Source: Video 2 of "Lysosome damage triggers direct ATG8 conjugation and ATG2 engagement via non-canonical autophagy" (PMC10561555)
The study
The authors use drugs that damage lysosomes, the acidic degradative organelles of the cell, in cultured human MCF10A cells, and test whether and how proteins of the ATG8/LC3 autophagy family respond to the damage.

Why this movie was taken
It is part of the basic description of live cells given a lysosome-damaging agent; a companion movie uses another agent, LLOMe. Here the agent is GPN (glycyl-L-phenylalanine 2-naphthylamide, 200 μM). The cells express GFP-LC3A (green), so the signal shows where the ATG8 family protein LC3A is; lysosomes themselves are not labelled. Single panel, spinning-disc confocal, image stacks every 30 s. The printed clock (min:s) runs from 00:00 to 29:30 over 60 frames. The exact moment of GPN addition relative to 00:00 is not stated. No scale bar is visible in the frames supplied.

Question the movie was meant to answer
Does the distribution of GFP-LC3A in the cell change during GPN treatment, and if so, when and how?

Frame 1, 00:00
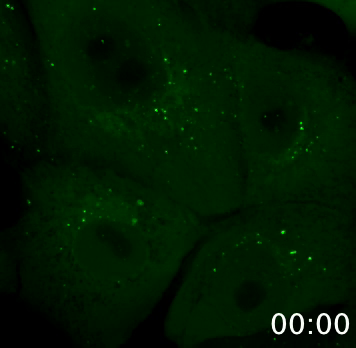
These epithelial cells hold most of their GFP-LC3A in a soluble pool, with only a small fraction gathered on discrete structures. LC3A is an ATG8 protein: it is normally diffuse through cytosol and nucleus until the ATG16L1-containing conjugation machinery links it to a membrane lipid. In autophagy that membrane is the growing autophagosome, which later fuses with a lysosome. In other systems, the same machinery can also attach ATG8 proteins directly to stressed single-membrane organelles, including lysosomes.

GPN enters lysosomes and is classically thought to be cleaved by cathepsin C, so that products accumulate and the organelle swells osmotically; other work finds that it raises lysosomal pH without cathepsin C and without early rupture (PMC6382017). The question is whether LC3A leaves the soluble pool for membranes, and how quickly.

At present the haze is about equally bright in cytoplasm and nuclei, sparing dark intranuclear bodies that are probably nucleoli. Scattered puncta, mostly near nuclei, are probably autophagosomes or autolysosomes from basal turnover; a few larger ones could be clusters or protein aggregates. No widespread ring-like coating is evident. With lysosomes unlabelled and the time of GPN addition unknown, this is a low-recruitment starting state, not a proven untreated baseline.

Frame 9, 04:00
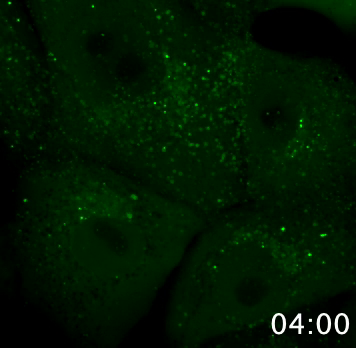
The cells have begun moving LC3A out of the soluble pool onto many small structures at once. The pattern holds nearly steady through 01:30, faint new puncta emerge around 02:00–02:30, and they multiply and brighten steeply by 03:30–04:00. The large binucleolate cell is now filled with them out to its edges, the cell below and to its right gathers them in a perinuclear band, and its lower-left neighbour lags, so cells differ in timing or extent. Older bright puncta persist among them, which argues against a simple focus shift.

So many dim sites arising near-synchronously suggest LC3A is being conjugated to membranes that already existed, plausibly GPN-stressed lysosomes, whose abundance and perinuclear-to-peripheral spread would fit. In other cells, building an autophagosome typically takes several minutes, so a burst of new autophagosomes is less likely but not excluded. Most sites are too small to show rings. The delay may reflect GPN entry and damage build-up, but the addition time is unknown.

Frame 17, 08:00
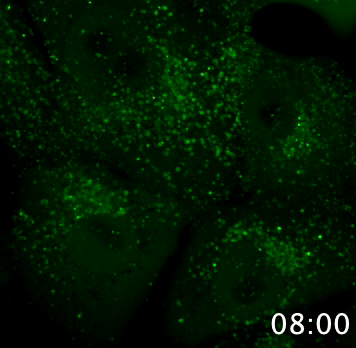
The cells keep loading LC3A onto membranes and are drawing down the cytosolic pool to do it, while the nuclear pool is barely touched. As puncta brighten steadily from 04:00 to 08:00, the cytoplasmic haze falls by about a fifth in the lower-left cell and by a third or more in the large upper and lower-right cells; nuclear haze loses less than a tenth. The membranes therefore consume cytosolic LC3A first. The steady nuclei also argue that bleaching and focus drift contribute little so far.

The lagging lower-left cell is catching up: its perinuclear patch brightens from soon after 04:00, along with puncta toward its outer edge, and becomes dense by 07:30–08:00. Its lag was therefore mainly one of timing, perhaps from different rates of GPN processing or lysosomal damage.

In the lower-right cell, the perinuclear cluster brightens largely in place, which favours LC3A accumulating on resident organelles, plausibly lysosomes, over vesicles converging from elsewhere. Beside the lower-left cell's cluster, one vesicle shows a brighter rim around a dimmer centre from about 06:00, as expected for LC3A on a limiting membrane. Most sites remain unresolved, so swelling, clustering and new autophagosomes remain possible.

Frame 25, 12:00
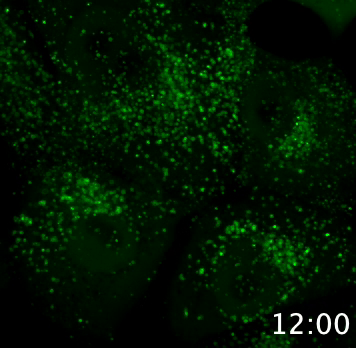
The cells are now loading more LC3A mainly onto sites that already carry it. From 08:00 to 12:00 the signal in puncta grows by half or more while their number rises only about 10–20%, without a second burst. In the lower-right cell the perinuclear cluster and the arc beside the nucleus stay in place as their grainy signal resolves into coarser bodies, which further supports conjugation onto resident organelles, plausibly damaged lysosomes. In the lower-left cell several vesicles now show as small rings, so LC3A there coats the limiting membrane of round vesicles. Elsewhere broadening could reflect swelling, clustering, fusion or simply brighter coats.

The soluble pool keeps shrinking, and nuclei now begin to drain too, though later than the cytoplasm: each clearly visible nucleus is brighter than the cytoplasm around it. Cytosolic LC3A is probably consumed directly, while nuclear LC3A must first exit; in other cell lines GFP-LC3 crosses the nuclear envelope slowly (PMC2843706). The lower-left nucleus drains least. The sliver of cell at the upper-right edge stays bright and mostly diffuse, which argues against bleaching as the main cause of dimming elsewhere; too little of it is visible to call it a non-responder.

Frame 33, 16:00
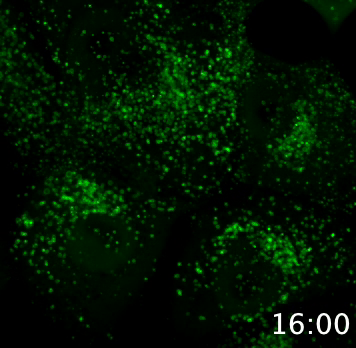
The cells are approaching a plateau at different rates, and recruitment has become a gradual top-up of sites that already carry LC3A. From 12:00 to 16:00 the signal in puncta rises by less than a fifth in the large upper and lower-right cells, but by more than a third in the late-starting lower-left cell and in the cell at the right. The layout of puncta holds, and small rings in the lower-left cell stand out more clearly as the haze around them falls, fitting LC3A on vesicle membranes.

The cytosolic pool keeps thinning. Nuclei drain behind it, and the lower-left nucleus still holds about three-quarters of its starting haze, fitting a slow-draining nuclear pool. Depletion of cytosolic substrate probably contributes to the slowdown, though saturated coats or a balance between conjugation and delipidation would look similar.

The labelled organelles are not immobilised: near the left edge of the lower-right cell, one bright punctum shifts position by about 13:30, then largely stays put. Short elongated elements in that cell's cluster could be tubules or touching vesicles; resolution cannot decide. Puncta persist without obvious clearance, so there is no sign yet that the response is reversing.

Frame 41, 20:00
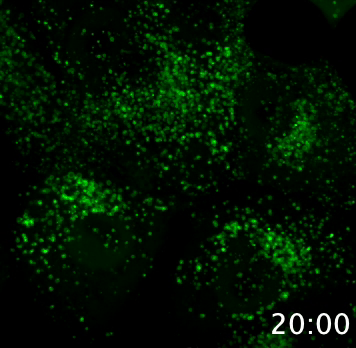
Most cells are holding the plateau: LC3A stays on the membranes it has reached, with no new burst and no obvious clearance. From 16:00 to 20:00 the signal in puncta changes little in the large upper cell and rises only slightly in the right and lower-right cells, whose perinuclear clusters keep their layout. Persistent puncta could mean stable lipidation or balanced conjugation and removal; this movie cannot separate them.

The lower-left cell, which started late, is still loading: its signal in puncta grows by almost a fifth. Small rings remain clear around its perinuclear cluster, fitting LC3A on the limiting membrane of vesicles. A larger dark space is also becoming more enclosed, as an initially C-shaped group of bodies extends around it. That could be a swollen vesicle coated unevenly, but the piecemeal outline also fits smaller vesicles packed around an unlabelled compartment.

That cell's nucleus still holds about two-thirds of its starting haze, while its cytoplasm is down to about a quarter. The cytosolic substrate is therefore low, and slow release from the nucleus may be what feeds the remaining rise.

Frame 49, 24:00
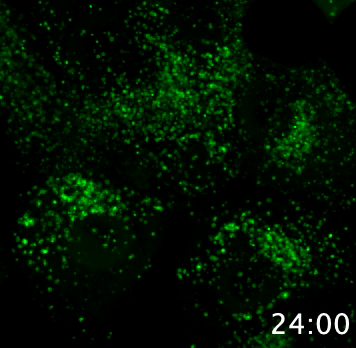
The cells are still holding LC3A on membranes, with neither a new wave of recruitment nor clear recovery. From 20:00 to 24:00 the lower-right cell's perinuclear cluster and the puncta trailing around its nucleus keep their places, with only short-range shuffling as bodies within the cluster shift against one another. Such limited movement suggests organelles that are crowded or tethered, though frames 30 s apart could miss brief excursions.

In the lower-left cell, recruitment levels off, and the prominent dark space becomes almost fully enclosed by LC3A-bearing bodies. The space itself does not clearly enlarge, so this looks more like coating or packing around an existing compartment than ongoing swelling, although one unevenly coated vesicle is still possible.

That cell's nuclear haze keeps falling, to a little over half its starting level, so a nuclear reserve remains and is still draining slowly.

Puncta in the large upper cell dim, by about a tenth in its part nearest the lower cells and less in its core, without blurring. Perinuclear clusters in the two lower cells do not dim in the same frames, so simple focus drift is less likely; bleaching, early delipidation or a change in cell height could each contribute.

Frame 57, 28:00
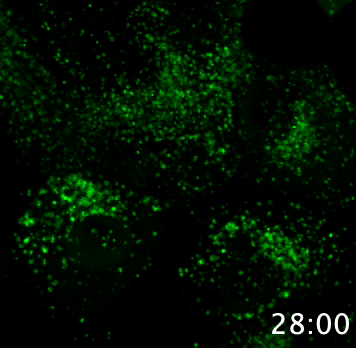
The cells remain on the plateau, with LC3A still on membranes about 25 minutes after the burst began, and neither a new wave nor clear recovery. Most bodies keep their neighbourhoods. In the lower-right cell, the perinuclear cluster becomes slightly coarser, with small dark gaps between its bodies, and the elongated group beside it gathers into a rounder clump. Vesicles there are probably touching, clustering or swelling slightly; fusion cannot be shown at this resolution.

The dark-centred outline in the lower-left cell neither grows nor collapses. That cell's nuclear haze falls from over half to about two-fifths of its starting level, yet its puncta no longer brighten. The nuclear pool is therefore still leaving or bleaching, and any new conjugation may only offset losses from membranes.

Dispersed puncta in the large upper cell dim by about another tenth, and those at the edge of the right-hand cell by somewhat more, while the clusters in the two lower cells hold. Total signal in every cell also falls by 6–9%, so bleaching is plausible and LC3A removal is not shown. Persistence suggests that the damage signal continues or delipidation is slow, but does not show whether the lysosomes have been repaired.

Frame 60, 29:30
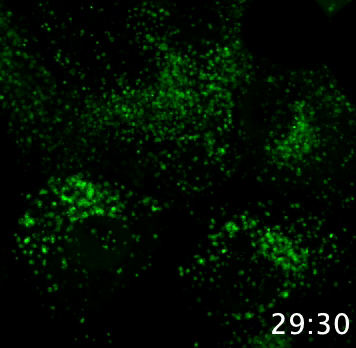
The cells end the movie still holding LC3A on membranes. Over these last 90 seconds they show no new burst and no clearance: the perinuclear clusters and scattered puncta keep their layout, with only local jostling in the lower-right cell's cluster. The faint haze in the lower-left nucleus is essentially unchanged, and slight brightness differences are too small to signify LC3A release.

Taken together, LC3A does redistribute. Recruitment starts mainly from about 02:00, with some cell-to-cell delay, and fills many sites over the next 15–20 minutes, drawing first on the cytosol and only after about 07:00–08:00 on the nucleus. The sites then persist, although dispersed puncta in some cells dim modestly. The speed, the abundance of sites, their brightening in place and the small rings in the lower-left cell favour direct conjugation to resident organelles, probably GPN-damaged lysosomes. The movie cannot prove this, because lysosomes are unlabelled and there is no untreated or conjugation-deficient comparison. A lysosomal marker would help. So would cells lacking autophagosome-initiation factors, or carrying the ATG16L1 K490 mutation that blocks single-membrane conjugation in other work (PMC9082624); loss of all ATG16L1 would affect both routes, and TECPR1 can act instead at damaged lysosomes (PMC10813570).

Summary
MCF10A cells begin with GFP-LC3A mostly soluble in cytoplasm and nucleus, plus a few puncta, probably from basal autophagy. ATG8 proteins become membrane-bound when the ATG16L1-containing machinery conjugates them to lipid. Under GPN, faint new sites appear from about 02:00–02:30 and multiply steeply by 03:30–04:00. One neighbour lags, its puncta rising only from about 04:00 and becoming dense by 08:00. The cytosol supplies the LC3A first: its haze falls from about 03:00, whereas nuclear haze holds nearly steady until 07:00–08:00 and then drains slowly, fitting slow nuclear exit of GFP-LC3 in other cells (PMC2843706). From 08:00 to 16:00 the cells mainly load more LC3A onto existing sites, while total signal per cell stays nearly constant in the large upper cell, as expected for relocation. Cells plateau between about 16:00 and 22:00, the late starter last. Clusters then persist, while dispersed puncta in some cells dim by up to about a third, perhaps through bleaching or LC3A removal. Many sites brightening in place, and small rings in the late cell, fit direct conjugation to resident organelles, probably damaged lysosomes. GPN may swell these or raise their pH (PMC6382017), but lysosomes are unlabelled and new autophagosomes are not excluded.

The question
Yes: LC3A moves from a diffuse pool to many perinuclear and scattered puncta. The movie answers whether and when clearly on its own clock: little change to 01:30, onset about 02:00–02:30, a steep rise by 04:00, delay in one cell, then a plateau reached between about 16:00 and 22:00. Comparing 00:00 with 08:00 and 16:00 shows the shift; 24:00 and 29:30 show persistence. "How" is only partly answered: cytosol empties before nucleus, existing sites brighten, and some are rings, but membrane identity and lipidation are not shown. The true lag after GPN is unknown, and without an untreated control the movie alone cannot prove that GPN caused the change. The companion LLOMe movie shows a similar relocation from about 04:00–05:00 on its own clock.

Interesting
First, the partly visible cell across the gap is still bright and mostly diffuse at 12:00, when its neighbours' cytoplasm has lost half or more of its haze. It shows only a few puncta, and over half of its haze remains at 24:00. High reporter expression could exceed conjugation capacity, or its lysosomes may be less damaged. Confidence is low because little of it is visible. Wider fields, correlating expression with response and a lysosomal pH reporter, would test this.

Second, the late-responding cell shows small rings from about 06:00–12:00 and ends with coarse bodies around a larger dark space, while the large binucleolate cell keeps finer puncta. Lysosomes may differ in swelling or clustering. The difference is fairly clear, its cause uncertain. Super-resolution imaging with LAMP1 and a preloaded luminal dextran would help.

Third, the gap beside that diffuse cell changes little until about 08:00, then nearly doubles in visible area by 29:30 as bordering cell edges withdraw. The diffuse cell first advances slightly before retreating. This could be ordinary motility or stress-induced retraction. The widening is clear, its link to GPN unknown. Vehicle-treated movies with membrane and adhesion markers would distinguish these.

